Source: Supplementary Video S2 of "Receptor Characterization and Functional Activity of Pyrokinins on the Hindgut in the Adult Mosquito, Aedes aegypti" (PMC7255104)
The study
The authors examine where receptors for pyrokinin neuropeptides are expressed in adult mosquitoes, which peptides activate them, and whether these peptides affect movement or ion transport in the hindgut.

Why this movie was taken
It is a sample recording from the motility assay on the ileum (anterior hindgut), whose contractions were too weak for the impedance method. A gut from a 4-day-old female was dissected, pinned through the midgut and rectum so the ileum between them could move freely, and filmed under a dissecting microscope in grey scale, with no fluorescent marker. On-screen labels name the condition. In the protocol each preparation was filmed for 2 min per step: baseline saline, added saline (vehicle control), 1 µM RhoprPK2b (a Rhodnius pyrokinin-2 similar to the mosquito's own), then 1 µM RhoprMIP-7 (a comparison peptide) with RhoprPK2b still present. Playback is at 300% speed; no clock or scale bar is known.

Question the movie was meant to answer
Does the contractile activity of the ileum differ between these conditions, and if so, how?

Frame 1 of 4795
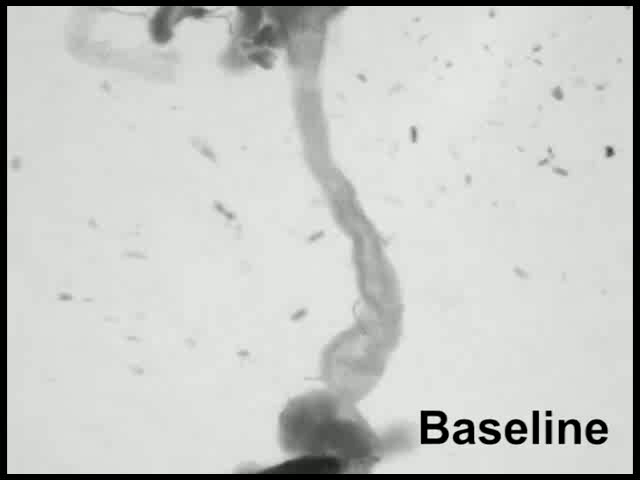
The mosquito hindgut carries Malpighian tubule urine and midgut residue to the rectum, and the ileum, its anterior section, propels that load. Its wall is a thin, cuticle-lined epithelium wrapped in visceral muscle; in insect guts generally, this muscle contracts rhythmically on its own, while neuropeptides adjust its rate and strength. Here the dense tissue at the upper end is probably the midgut–hindgut junction with attached tubules, where the gut funnels through the pylorus into the ileum. The dark, rounded mass at the other end is probably the rectum, near its pin.

The experiment asks whether a pyrokinin-2, acting on receptors in the hindgut, changes ileal contraction. Pyrokinins were first known for stimulating cockroach hindgut, but their effect need not be the same here. MIP-7 belongs to the myoinhibitory peptides, making it a useful comparison.

The ileum is now in baseline saline, with no added peptide. It is narrow and smooth anteriorly, then wider posteriorly, where its translucent wall shows lengthwise folds and the tube bends with an indented side. That could be local muscle shortening or simply slack in a tube free to move between its pins. One frame shows shape, not rhythm, so activity cannot yet be judged.

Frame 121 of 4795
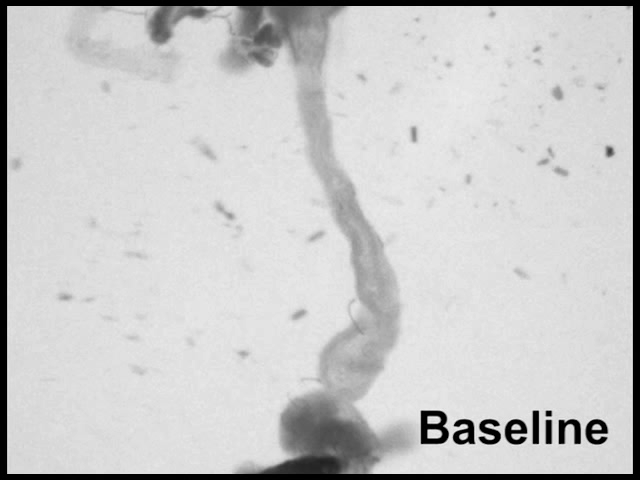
The unstimulated ileum makes its first clear spontaneous contraction here, after about ten quiet seconds, and has almost recovered by this frame. Its shape stays nearly unchanged until frame 97. By frame 105 the posterior bend has sharpened, the lengthwise folds there look less distinct, and the junction side of the tube has shifted slightly. By frame 121 the bend is close to its former shape. The surrounding particles hold still, so the gut itself moved. If the movie covers four 2-minute steps, each frame is about 0.1 seconds and the whole twitch took about two, which fits a brief muscle contraction better than slow drift.

A fine strand beside the bend, perhaps a trachea, bows away from the wall at the peak and then flattens back, as if the tissue beneath it had shortened or rotated and then released. No deep constriction forms or travels along the tube, so this is a weak, local contraction rather than visible peristalsis. It was probably generated by the muscle itself, since no peptide has been added, though residual release from cut nerve endings is possible. One movement does not establish a rate.

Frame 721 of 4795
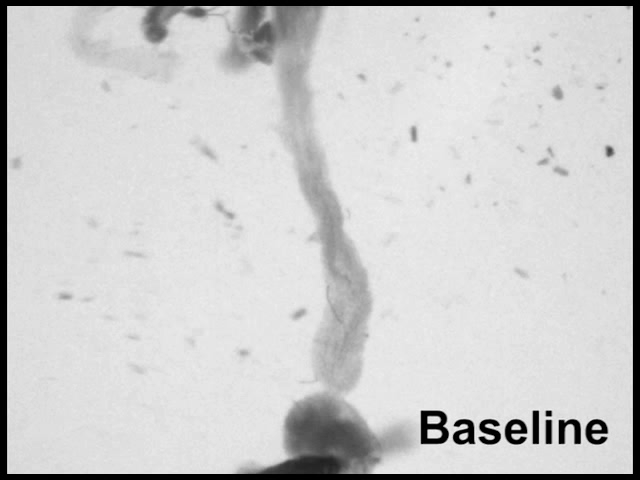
The baseline ileum contracts repeatedly, roughly every 10 seconds on the eight-minute estimate, while its resting posture slowly straightens. Movements begin at about frames 201, 297, 401, 505 and 593, with a further one near 345. They differ in site: the mid-ileum kinks at 297 and 505, the posterior wall shortens and sharpens its bend at 345 and bunches at 401, and the middle and posterior wall gather together at 601. At 401 the tube ahead is pulled straight and pale. Each is mostly over within one to a few seconds, so the muscle is probably firing brief, local contractions with a loose rhythm and no fixed site.

Between contractions the tissue at the anterior junction withdraws toward the midgut by about 7% of the free ileum's length from frame 281 to 705, while the ileum's lower end stays by the rectum. The posterior bend opens accordingly, and the strand on it shifts a little anteriorly. Midgut shortening between its pin and the pylorus could take up the slack this way, though loss of tone or unfolding within the ileum may contribute. That slow change is separate from the contractions.

No constriction is seen to run the length of the tube, so the contractions are local rather than clearly peristaltic.

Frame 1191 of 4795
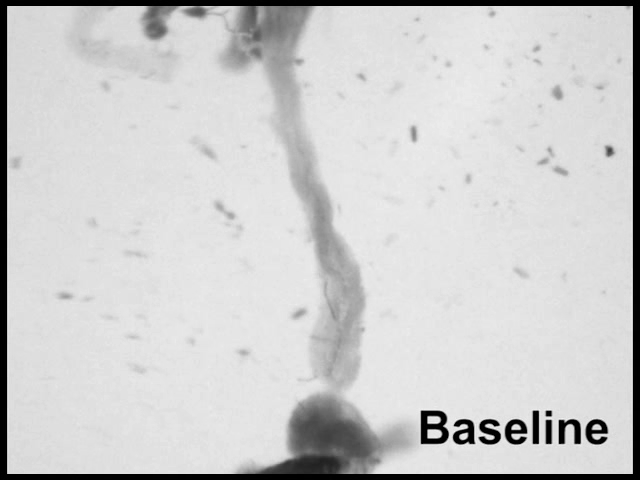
The ileum keeps contracting at much the same pace, then produces its strongest baseline contraction and falls quiet, all without added peptide. By frame 745 the posterior wall bunches above the rectum, and a mid-ileal kink replaces it by 761. Smaller shortening follows near 793, the middle and posterior wall gather at 897–905, and the mid-ileum kinks again at 993–1009. Successive bouts therefore still start about 10 seconds apart on the eight-minute estimate.

At frame 1033 the posterior wall gathers into a short, dense bend, the stretch ahead becomes smooth and pale, and the strand bows away from the wall. By 1057 the posterior wall has lengthened while the anterior ileum narrows to a waist and the middle thickens; by 1073 the tube is close to its resting shape. The whole sequence takes about four seconds. Longitudinal muscle probably shortened the posterior wall, then circular or longitudinal muscle acted farther forward. The anterior waist is lost within about two seconds and is not followed rectum-ward, so it does not establish a travelling wave.

From 1073 to the end of this interval, about 12 seconds, the ileum is still. Baseline activity is thus frequent, short contractions of changing site, with one longer pause, and later conditions must be judged against that.

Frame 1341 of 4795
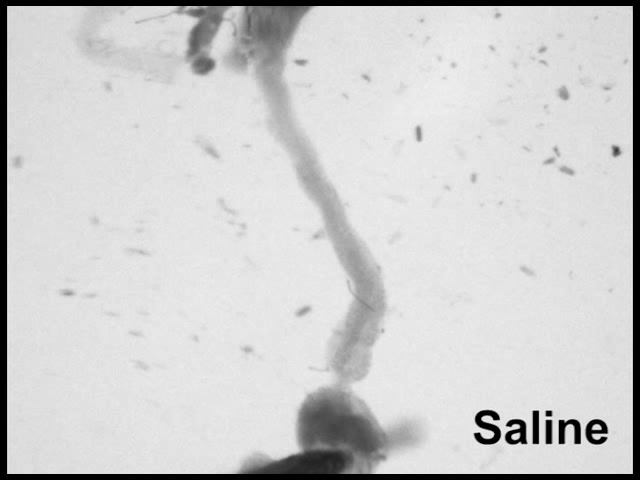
Under saline, the vehicle control, the ileum rests briefly, then contracts strongly in its posterior part and is already relaxing, without any peptide. The tube's new posture just after the label changes comes across a probable cut between recordings, so handling or unseen movement could explain it, and it shouldn't be counted as a contraction. From frame 1201 to 1313 the wall barely moves. By 1321 the posterior wall has shortened, and by 1329 it is bunched into a dense, creased bend against the rectum, with the strand bowed on its inner side and the tube ahead smooth and pale. By 1341 the segment is lengthening again and the bend is opening.

The label changes exactly a quarter of the way through, which supports the eight-minute estimate: about 11 seconds of quiet, then a contraction that develops and starts to release within roughly two. That speed, and the resemblance to the strongest baseline event, again suggest longitudinal muscle shortening in the posterior wall, possibly with some pull from the midgut. Adding saline has therefore not abolished spontaneous activity, but one event cannot show whether its rate has changed.

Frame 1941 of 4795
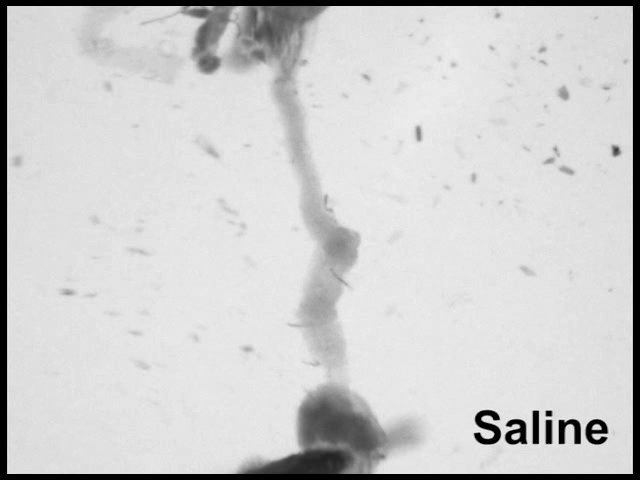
The vehicle-treated ileum contracts again and again, then sends a contraction from the junction toward the mid-ileum. The posterior wall bunches at about frames 1353–1377, 1505, 1657, 1769 and 1841, each time with the anterior tube straight and pale, and most hold for only one to three seconds on the eight-minute estimate. Between two of these, at 1593–1633, the mid-ileum kinks instead and holds for about four seconds. The strand lies on the inner side of the bend in some contractions and juts from the outer side in others, such as 1369 and 1769, so the wall probably rotates or shortens unevenly as well as lengthwise.

After the contraction at 1841–1849, the posterior wall lengthens and a bend appears just below the junction at 1873. A pale, narrow waist with denser tissue behind it then moves rectum-ward through 1881 and 1897 to reach the mid-ileum by 1905–1921, where the wall folds into a dense knot still present at 1941. This is a travelling contraction, crossing about a third of the free ileum in roughly 4–5 seconds, the direction that would propel contents. Circular muscle may narrow the waist while longitudinal muscle gathers the tissue behind it. It has not passed the mid-ileum as a knot, and no contents are seen moving. Strong, frequent activity clearly persists without peptide.

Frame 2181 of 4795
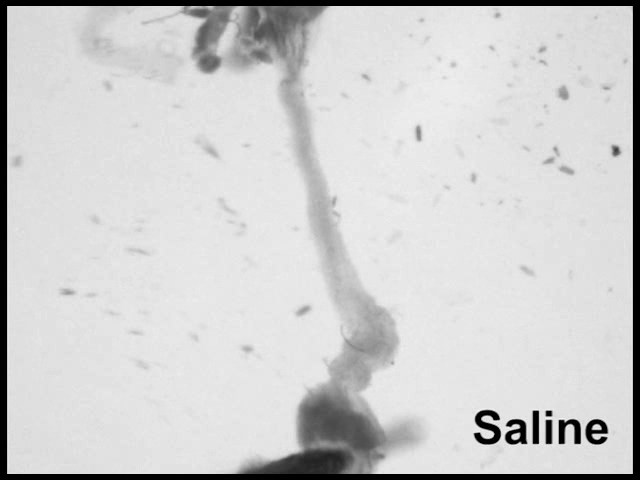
The vehicle-treated ileum resolves its mid-ileal knot and then makes two more strong posterior contractions, still without peptide. The knot has opened out by frame 1961. By 2001 the posterior wall has shortened, and it stays bunched against the rectum through 2017 before lengthening by 2025. The tube then rests for about 10 seconds on the eight-minute estimate, until 2137, when the wall folds with the strand lying toward the outer side of the bend. By 2169 that fold has turned into a dense, creased bend with the strand on its inner side, and it is held through 2181.

Each time, the anterior ileum becomes straight and pale and the junction moves toward the rectum, then withdraws as the posterior wall relaxes. A taut anterior tube favours active posterior shortening, probably by longitudinal muscle, over passive buckling caused by midgut relaxation alone, though the midgut may still contribute.

These onsets are about 14 seconds apart. Dense bunching of this kind also appeared at 1321, 1505, 1657 and 1841, so in vehicle saline it recurs every 14 to 18 seconds, a loose rhythm with other, briefer movements between. Strong contractions at that pace set a demanding comparison for RhoprPK2b.

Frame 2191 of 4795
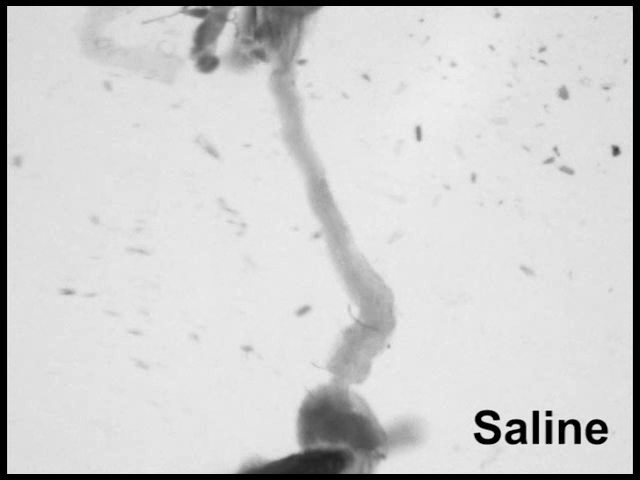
The posterior ileum abruptly releases its contraction. Its bunched wall holds almost unchanged until about frame 2185, then by 2189–2191 has lengthened into a smoother, oblique segment. The strand rides anteriorly and the junction withdraws toward the midgut. On the eight-minute estimate, most of the release took about 0.6 seconds or less.

The anterior ileum keeps roughly the same length as it shifts, so the added length comes mainly from the posterior wall. Its longitudinal muscle probably let go while the midgut and anterior tube, stretched by the contraction, recoiled. Active midgut shortening could add to the pull. The mid-ileum also looks narrower and darker, perhaps from circular muscle tightening there or simply rotation and lost distension. It does not knot, and no travelling constriction is evident.

The shape had been held with little change for about two seconds or more, so the muscle was probably kept active and then switched off quickly, rather than relaxing passively at a slow rate.

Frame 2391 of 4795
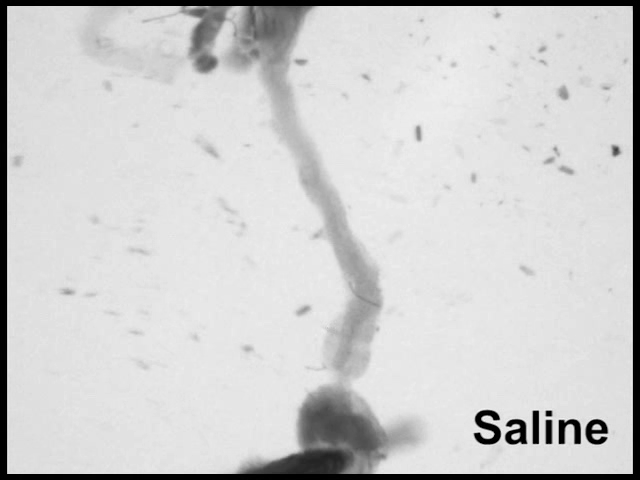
The posterior ileum is finishing its relaxation and settling into a quiet spell, still in vehicle saline. After the abrupt release, its bend keeps opening, mostly by frame 2291, with only small adjustments afterwards. The strand creeps anteriorly and the wall between it and the rectum lengthens, showing a darker lengthwise core with pale, scalloped margins. The core is probably folded lining or contents in a narrowed lumen, and the scallops may reflect bands of circular muscle.

The tissue by the junction also creeps back toward the midgut, about two-thirds as far as the strand, while the ileum's lower end stays by the rectum. Slow posterior relaxation and a gentle pull or recoil from the midgut could therefore both contribute, and the frames do not separate them.

No contraction interrupts this spell, about 19 seconds on the eight-minute estimate. It is the longest pause so far, and it exceeds the 14 to 18 seconds that had separated dense posterior contractions, so the loose rhythm in saline can lapse without any peptide. The spell is still unbroken when this interval ends.

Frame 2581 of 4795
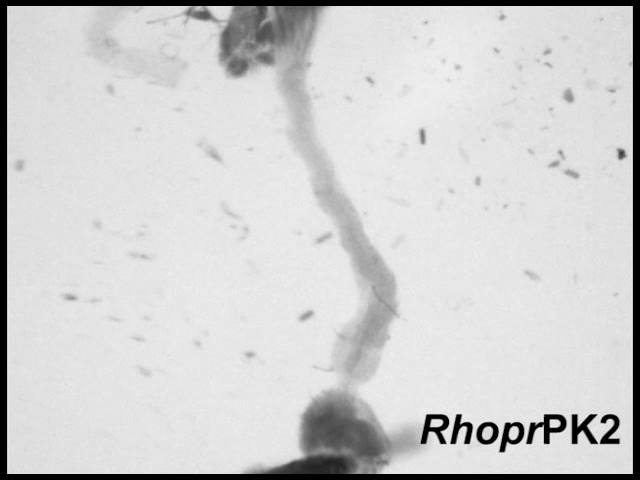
The ileum now has RhoprPK2b in its bath and stays quiet, with no strong contraction seen. The label changes between frames 2391 and 2423, and the tube's slightly different bend and the junction's new position come with a small shift of the whole field, so a cut and handling probably explain them. From 2423 to 2581, about 16 seconds on the eight-minute estimate, the posterior bend, the strand and the folded core barely move, and only slight wall adjustments appear.

This could be an early inhibitory effect. In moth pheromone glands, pyrokinin receptors raise cell calcium, which in muscle would favour contraction, so inhibition here would probably need different coupling or an indirect route. However, the quiet began in vehicle saline, where spells this long also occurred, and brief twitches could be missed. The peptide has not visibly triggered sustained shortening, nor does the wall clearly lengthen or widen as lost tone might predict. A longer silence is needed to distinguish inhibition from an ordinary pause.

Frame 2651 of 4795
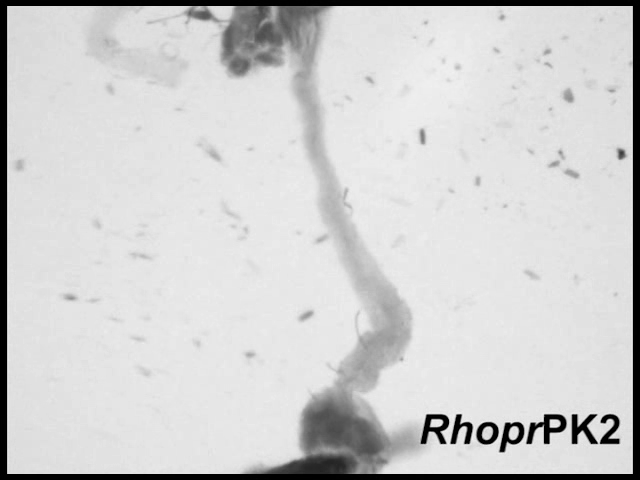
Even with RhoprPK2b in the bath, the posterior ileum can still contract strongly: it shortens fast, holds, then begins to let go. Between frames 2581 and 2593, about 1.2 seconds on the eight-minute estimate, its wall bunches into a dense bend against the rectum. The ileum ahead is pulled straight and pale, and the folded funnel at the anterior junction is drawn toward the rectum. This again fits active shortening of posterior longitudinal muscle.

The posture then holds almost unchanged through frame 2639, about five seconds, so the muscle probably stays activated rather than giving a single twitch. By 2651 the posterior wall is lengthening and the junction is withdrawing, but relaxation is incomplete.

The posture resembles the contractions in vehicle saline and is at least as dense, but most of those were held for only one to three seconds. The earlier quiet was therefore not complete inhibition, and strength shows no loss. The peptide could still lower contraction frequency, or its effect could be developing slowly; one longer hold cannot decide, nor does it show stimulation.

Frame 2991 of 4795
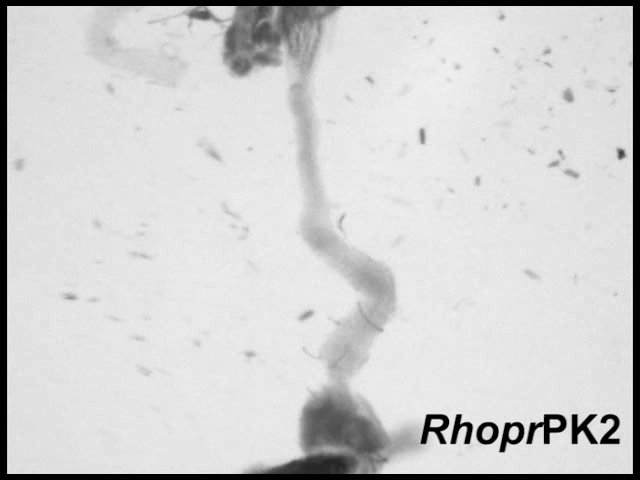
Under RhoprPK2b the ileum rests with only a small twitch, then contracts posteriorly and sends a contraction along its length toward the rectum. After relaxing it is still until about frame 2801, when the middle and posterior wall shifts slightly and returns by 2817. By 2865 the posterior wall bunches moderately, pulling the strand toward the rectum, and holds for about four seconds.

At 2913 the funnel at the junction narrows and darkens, and by 2921 the ileum just below it bends sharply. The posterior wall meanwhile lengthens. A pale, narrow waist with denser tissue behind it then runs rectum-ward, reaching the mid-ileum by 2945 and gathering the posterior wall into a dense mass by 2969–2985. The front crosses about two-thirds of the free ileum in roughly six seconds on the eight-minute estimate. This is a peristalsis-like wave, probably beginning with pyloric circular muscle, with longitudinal muscle recruited in turn. By 2991 the dense mass is loosening and a zigzag remains, with the anterior stretch straight and the junction nearer the rectum.

The peptide has therefore silenced neither local contraction nor coordinated propulsion, and the dense posterior bunching is again strong. The contractions are, however, spaced more widely than in vehicle saline so far.

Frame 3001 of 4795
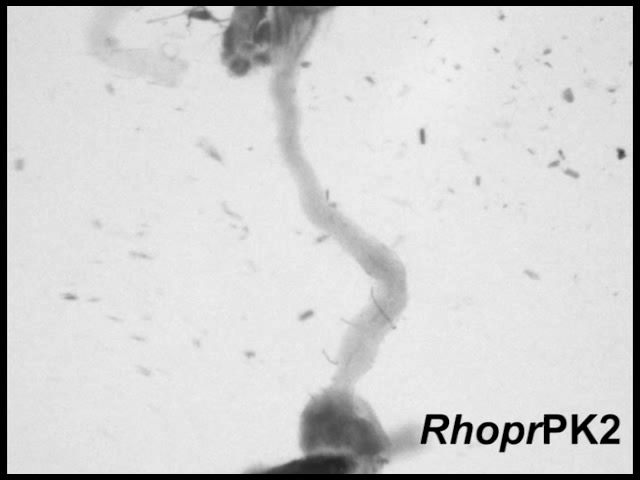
The ileum, still in RhoprPK2b, lets go of the tension left by its wave. By frame 2998, about 0.7 seconds on the eight-minute estimate, the mid-ileal kink has softened into a gentle curve. The pleated anterior funnel has withdrawn toward the midgut, carrying the anterior ileum with it at nearly unchanged length. The wall between the kink and the posterior strand has lengthened, with a smaller gain nearer the rectum, and little more moves by 3001.

Longitudinal muscle in the middle and posterior ileum, probably active on one side more than the other, has likely relaxed, letting the stretched funnel and midgut recoil. Midgut shortening alone should have pulled the anterior tube tauter, yet that tube bows, so the midgut is at most a minor contributor. The release is about as fast as the one in vehicle saline, so the peptide has not visibly slowed relaxation here, though contraction rate remains undecided.

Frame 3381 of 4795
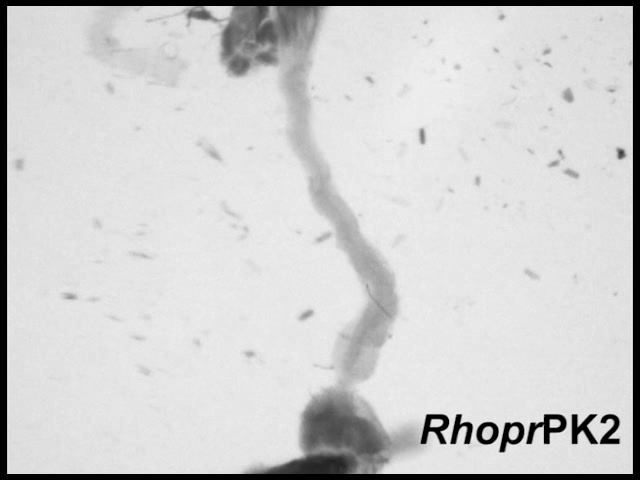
The ileum, still in RhoprPK2b, finishes relaxing and enters a long quiet spell. By frame 3064, about six seconds on, the zigzag's posterior bend has opened further. The segment by the rectum is broader, with its folded core and pale margins visible again. A small crease remains in the mid-ileum, probably slack taken up as tension fell. Little else changes until about 3321, roughly 28 seconds on the eight-minute estimate, apart from a slow sideways settling of the anterior tube.

Between 3321 and 3337 the middle and posterior ileum shifts slightly and returns within about 1.6 seconds, a single weak twitch that gathers no dense tissue, and the tube is then still again through 3377. The muscle is thus not fully silent, but this pause is longer than any seen in baseline saline (about 12 seconds) or vehicle saline (about 19 seconds). That is what lower contraction frequency under the peptide would produce, although one gut recorded in a fixed order cannot separate the peptide from time in the dish.

Because the core and pale margins persist at rest, they probably reflect a folded lining, perhaps with circular tone.

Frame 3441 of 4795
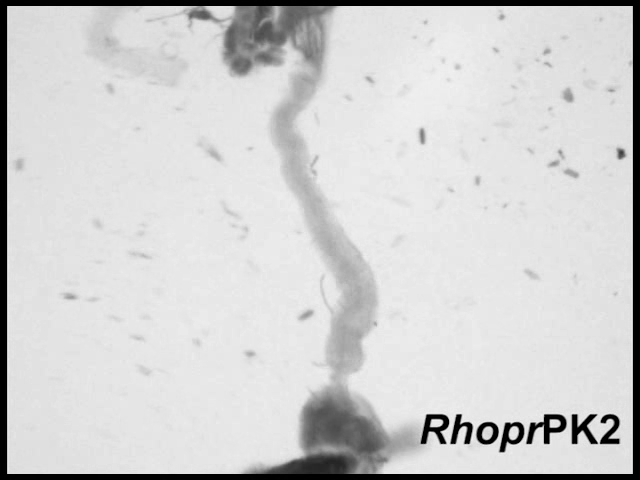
The ileum, still in RhoprPK2b, breaks its long quiet with another strong posterior contraction and then begins a second one at the other end. Within about a second its wall bunches into a dense bend against the rectum, and the anterior tube is drawn straight and pale. This again fits longitudinal muscle shortening. The posture holds from frame 3385 to about 3425, at least four seconds, then the wall lengthens within roughly 1.5 seconds, carrying the strand anteriorly.

Before the posterior wall lets go, at 3425, the funnel at the anterior junction narrows and darkens, and by 3441 the anterior ileum is sharply bent just below it. The same order opened the earlier wave at 2913–2921. Pyloric circular muscle has probably tightened and started a new contraction, with the bend produced by active shortening on one side, although slack from the lengthening posterior wall could add to it. A waist near the rectum suggests that posterior relaxation is incomplete or uneven.

Dense bunching is as strong as in vehicle saline, so the peptide shows no sign of weakening it. Longer gaps between contractions remain the plausible effect.

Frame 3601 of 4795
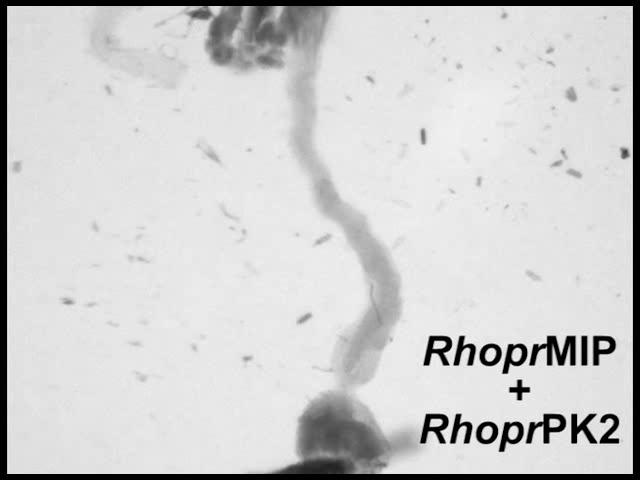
The ileum does not settle after its last contraction but carries another along its length toward the rectum. The bend just below the junction at frame 3441 gives way to a pale waist with dense tissue behind it by 3449. That front reaches the mid-ileum by 3457, stalls there for about two seconds on the eight-minute estimate as a kink above a long, straight posterior segment, then knots at 3481 and moves on, so that dense tissue lies near the rectum by 3497–3513. It crosses about two-thirds of the free ileum in roughly six seconds. The steps are continuous enough to call it a travelling contraction rather than separate ones, and the direction is the one that would propel contents, though none are seen moving. By 3521 the anterior tube is straight and pale, and by 3548 the posterior wall has relaxed.

This wave began at the pylorus, like the one before it, so RhoprPK2b leaves the muscle able to coordinate propulsion from end to end. The peptide therefore does not inhibit completely. The MIP label then appears with a field shift, so the altered bend probably reflects a cut. In Rhodnius hindgut, MIP-7 lowers contraction frequency and amplitude without abolishing them at 1 µM (PMC3390896), but it is too early to judge here.

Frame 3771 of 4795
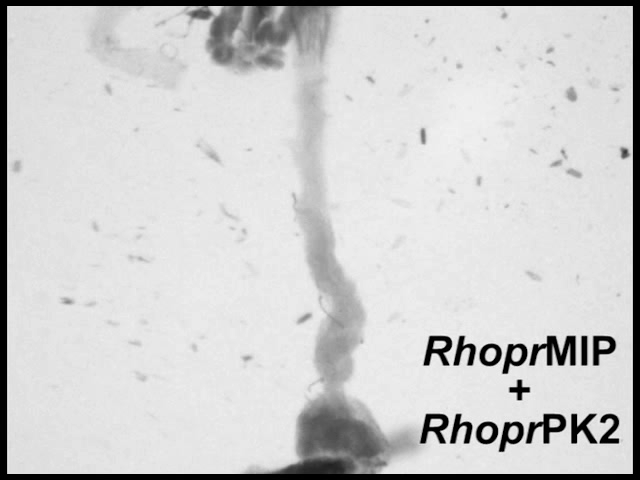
With RhoprMIP-7 and RhoprPK2b both in the bath, the ileum rests and then contracts, so the pair has not silenced its muscle. Through frame 3743, about 14 seconds on the eight-minute estimate, the posterior bend, strand and folded core barely move. By 3771, less than three seconds later, the wall above the rectum has gathered into a lumpy, creased segment. The core and pale margins are no longer distinct, the strand bows outward, and the pleated funnel at the junction is drawn toward the rectum. The anterior ileum becomes straight and pale, again fitting posterior longitudinal shortening that pulls the tube taut.

The anterior tube also looks slightly wider, possibly because the contraction pushes fluid forward or circular muscle there loosens. The bunching looks looser than at 2593, but this view may have caught the contraction before or after its peak. Quiet spells this long also occurred in vehicle saline, and the time since MIP-7 was added is unknown, so slower or partial inhibition remains possible.

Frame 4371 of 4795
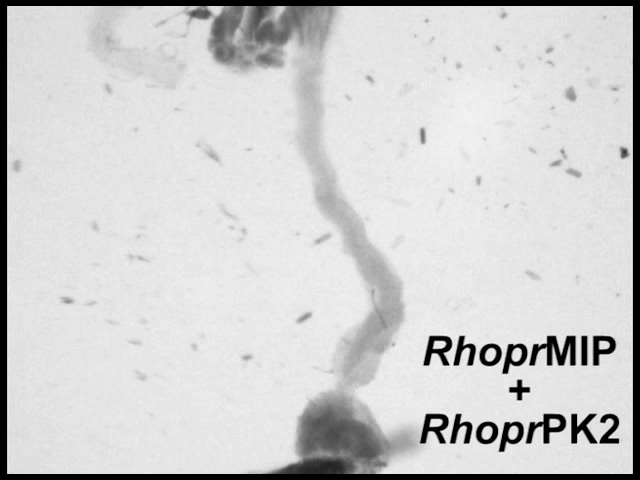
With both peptides in the bath, the ileum finishes one long bout of activity and then goes quiet. The contraction seen at frame 3771 holds to about 3825 and loosens by 3849; a brief blur of the whole field at 3801 is a disturbance of the preparation or focus, not gut movement. By 3857 a second, stronger contraction bunches the posterior wall against the rectum with the anterior tube pale. Around the same time the junction's funnel narrows and darkens, and a kink that is above the mid-ileum at 3873 moves rectum-ward to meet the bunched wall by about 3921. This looks like a travelling contraction from the pylorus, as under RhoprPK2b alone.

The posterior wall then lengthens at 3929, bends again by 3945–3985 with the strand along the outer side, and relaxes by 4001. The tube has probably twisted through uneven or one-sided shortening, so strand movements I read earlier as shortening may include some rotation.

Apart from slight shimmer near 4041–4073, nothing moves from 4001 through 4371, at least 37 seconds on the eight-minute estimate. No pause in saline exceeded about 19 seconds, so this fits reduced frequency. The pause under RhoprPK2b alone was about 28 seconds before a weak twitch, so how much MIP-7 adds is not clear from one gut.

